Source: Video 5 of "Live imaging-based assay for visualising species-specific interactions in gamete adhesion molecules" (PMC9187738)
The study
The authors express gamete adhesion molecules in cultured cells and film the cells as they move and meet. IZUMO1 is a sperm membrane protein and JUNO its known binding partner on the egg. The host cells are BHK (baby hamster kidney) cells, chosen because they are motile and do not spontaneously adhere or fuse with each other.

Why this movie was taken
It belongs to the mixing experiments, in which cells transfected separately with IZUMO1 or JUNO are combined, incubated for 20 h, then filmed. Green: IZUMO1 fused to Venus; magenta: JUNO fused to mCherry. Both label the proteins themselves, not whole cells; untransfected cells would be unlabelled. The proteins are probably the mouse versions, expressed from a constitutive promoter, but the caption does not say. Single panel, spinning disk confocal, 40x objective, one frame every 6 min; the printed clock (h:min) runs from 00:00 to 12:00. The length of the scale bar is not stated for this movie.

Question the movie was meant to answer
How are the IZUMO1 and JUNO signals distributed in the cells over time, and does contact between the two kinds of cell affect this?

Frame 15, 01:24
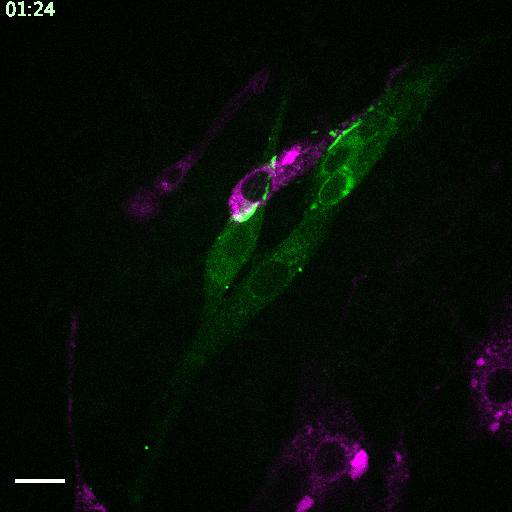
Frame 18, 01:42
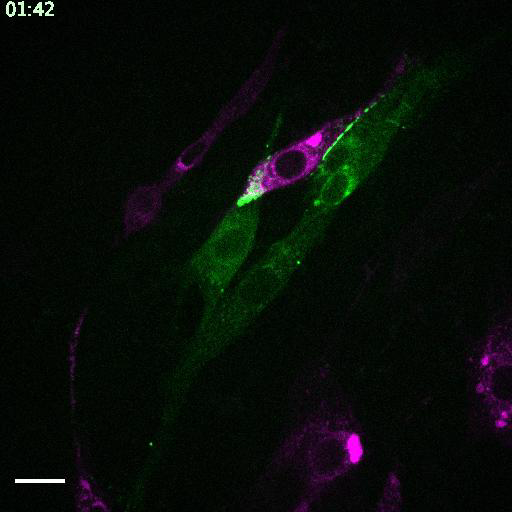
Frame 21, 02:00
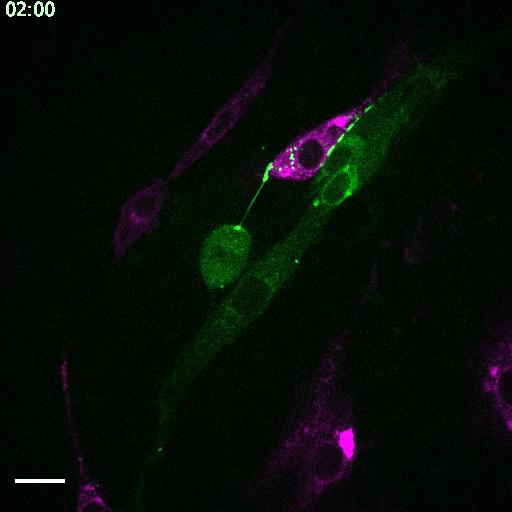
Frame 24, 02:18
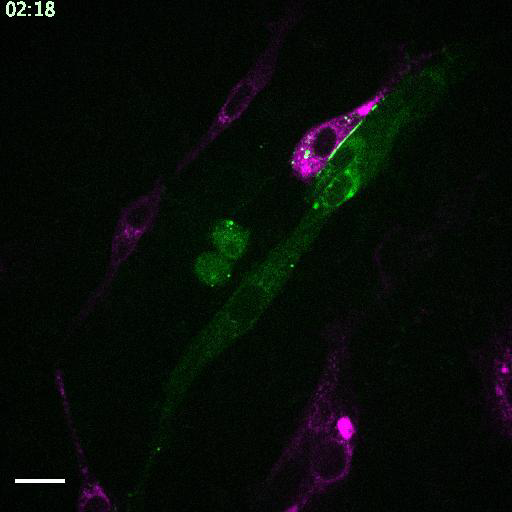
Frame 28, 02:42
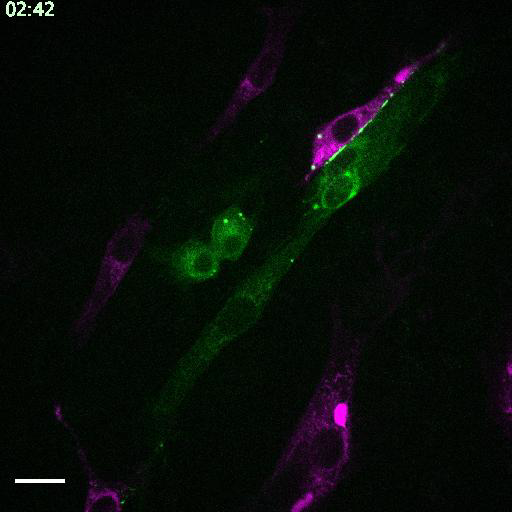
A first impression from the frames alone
Protein transfer looks one-way: IZUMO1 passes to the JUNO cell, but no JUNO is seen on the donor. The frames show IZUMO1 puncta, some overlapping JUNO, in the JUNO cell from 02:00. They stay after the tether to the dividing donor fails by 02:12. The two daughters carry IZUMO1 spots with no visible JUNO. Transfer fits the movie's stated theme; the asymmetry is the less expected part. A GPI-anchored protein such as native JUNO should be the easier partner to pull out of a membrane, yet the transmembrane partner moves. Inference: the donor membrane tears beside the bound patch, or the JUNO cell actively engulfs it. The asymmetry may partly reflect detection, because a small amount of JUNO could be hidden by Venus signal.

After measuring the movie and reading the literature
IZUMO1 moves to JUNO cell, already reported
When a cell carrying the sperm protein IZUMO1 pulls away from a cell carrying its egg partner JUNO, spots of IZUMO1 stay with the JUNO cell and no comparable amount of JUNO is seen going the other way, a one-way transfer that the authors already describe, count and illustrate.

What cannot be settled comes first. The movie cannot show whether a little JUNO returns to the IZUMO1 donor, nor whether the JUNO cell engulfs IZUMO1 or the donor tears. That needs raw channels, swapped colours, membrane dyes and inhibitors.

What is seen is one event. An IZUMO1 patch shared with a JUNO cell stretches into a tether as its donor rounds up and divides. The tether is broken at frame 22 and gone at 23. Green peaks inside the JUNO outline go from 2 at frame 19 to 6-7 at 20-21, and fall to 2 by 27-28; 2-5 are also counted at 14-18, when the cells overlap. They are not bleed-through, because bright magenta bodies carry almost no green.

No clear JUNO is visible on the two daughters. Compression leaks small green spots into magenta, so corrected ratios were compared. The daughters read 0.115 and 0.067, no higher than the donor before the break, 0.108. One small isolated bystander spot reads 0.172, but a better size-matched bystander pair reads 0.044, below the upper daughter and below donors 2 and 3 (0.151 and 0.086). That goes against a strict absence. Injected signal shows that near-equal JUNO would have been seen, whereas about 0.1-0.2 of Venus might not.

IZUMO1 arrives in 3 of 3 JUNO cells scored in this movie, chosen because spots were noticed, and in 1 of 2 other movies examined. Video 4 also holds a possible reverse case.

The source paper already reports it: 15/54 contacts for IZUMO1, 4/54 for JUNO, 'unilateral, not bilateral, in each cell pair', citing this video. Fig. 3C appears to be this cell, and Fig. 3D plots the inequality. With human proteins the direction reverses, 0% against 65%, so the direction is not fixed. Supplementary Fig. S10 shows accumulation only.

The supposed surprise is weak. A direct survey in immune cells found GPI-anchored proteins inefficiently transferred, and JUNO is excluded from mature IZUMO1 contacts; applying either here is inference.

Best explanation: binding-dependent extraction or trans-endocytosis of IZUMO1 by the JUNO cell, about 75%, mechanism untested. The nearest paper is the source itself. Only the coincidence with donor division was not found there, and it is 1 of 3 events, so it adds little.

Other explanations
1. Some JUNO does return but is hidden: about 40% for a small amount. For: upper daughter 0.115, donor 2 0.151 and donor 3 0.086 exceed the size-matched bystander pair at 0.044; the paper notes difficulty seeing JUNO at membranes. Against: no rise from the donor before the break (0.108), and the isolated bystander spot is higher (0.172). Donor 2 also sits near another JUNO cell, so its excess need not be transfer.
2. Spots lie on the JUNO cell surface, not inside: about 20%. For: one plane; a green dot remains on the substrate. Against: spots travel with the cell, near the nucleus.
3. Donor spots are the recoiled tether and existing IZUMO1 vesicles: about 75%. The upper spot is at the tether root in frames 20-22 and other puncta predate separation. This makes them a weak test for returned JUNO.
4. Bleed-through or compression creates the green spots: under 2% (M 152-253 with G 6-14).
5. The premise that GPI-anchored JUNO should move more easily: not supported; GPI proteins were inefficiently transferred in a direct survey in immune cells.

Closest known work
PMC9187738 (source; opened, passages): same event, direction and one-way claim, with counts. Left as new: nothing in the main claim. Donor division at the moment of separation was not found in the passages read, and is one event.
PMC2806835 (opened, passages): GPI-anchored proteins inefficiently transferred by trogocytosis to T and B cells, transmembrane proteins variable; different cells and proteins; undercuts the stated surprise.
PMC4660202 (opened, passages): JUNO largely excluded from the mature IZUMO1 interface between cultured cells and eggs; no transfer in passages read.
PMC3946293 (opened, passages): VE-cadherin passes whole between cells in both directions; homophilic pair.
PMC5836524 and PMC9671554 (abstracts in search only): Eph/ephrin trans-endocytosis; IZUMO1-driven fusion.

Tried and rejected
Correction to my first version: I called the isolated bystander spot size-matched. It is smaller (area 14 against 24), so it overstates leak; the matched pair reads 0.044, and the claim was narrowed. 
Raw red dots on donor spots rejected as proof of JUNO, since bystanders show them. Synthetic re-encoding predicts leak of only 0.013, far below every real control, so it is used for sensitivity and not as the baseline. Magenta at recipient spots was too uneven to judge JUNO enrichment. Spot counts in the large JUNO cell include magenta vesicles and are not transfer counts. Tether M 44 at G 169 was not separable from leak or the adjoining JUNO cell. 
Against a one-way rule: Video 4's dim IZUMO1 cell has perinuclear magenta, 55.6 against a cell median of 4.4 at frame 69; it is visible from frame 1, so co-expression is possible.

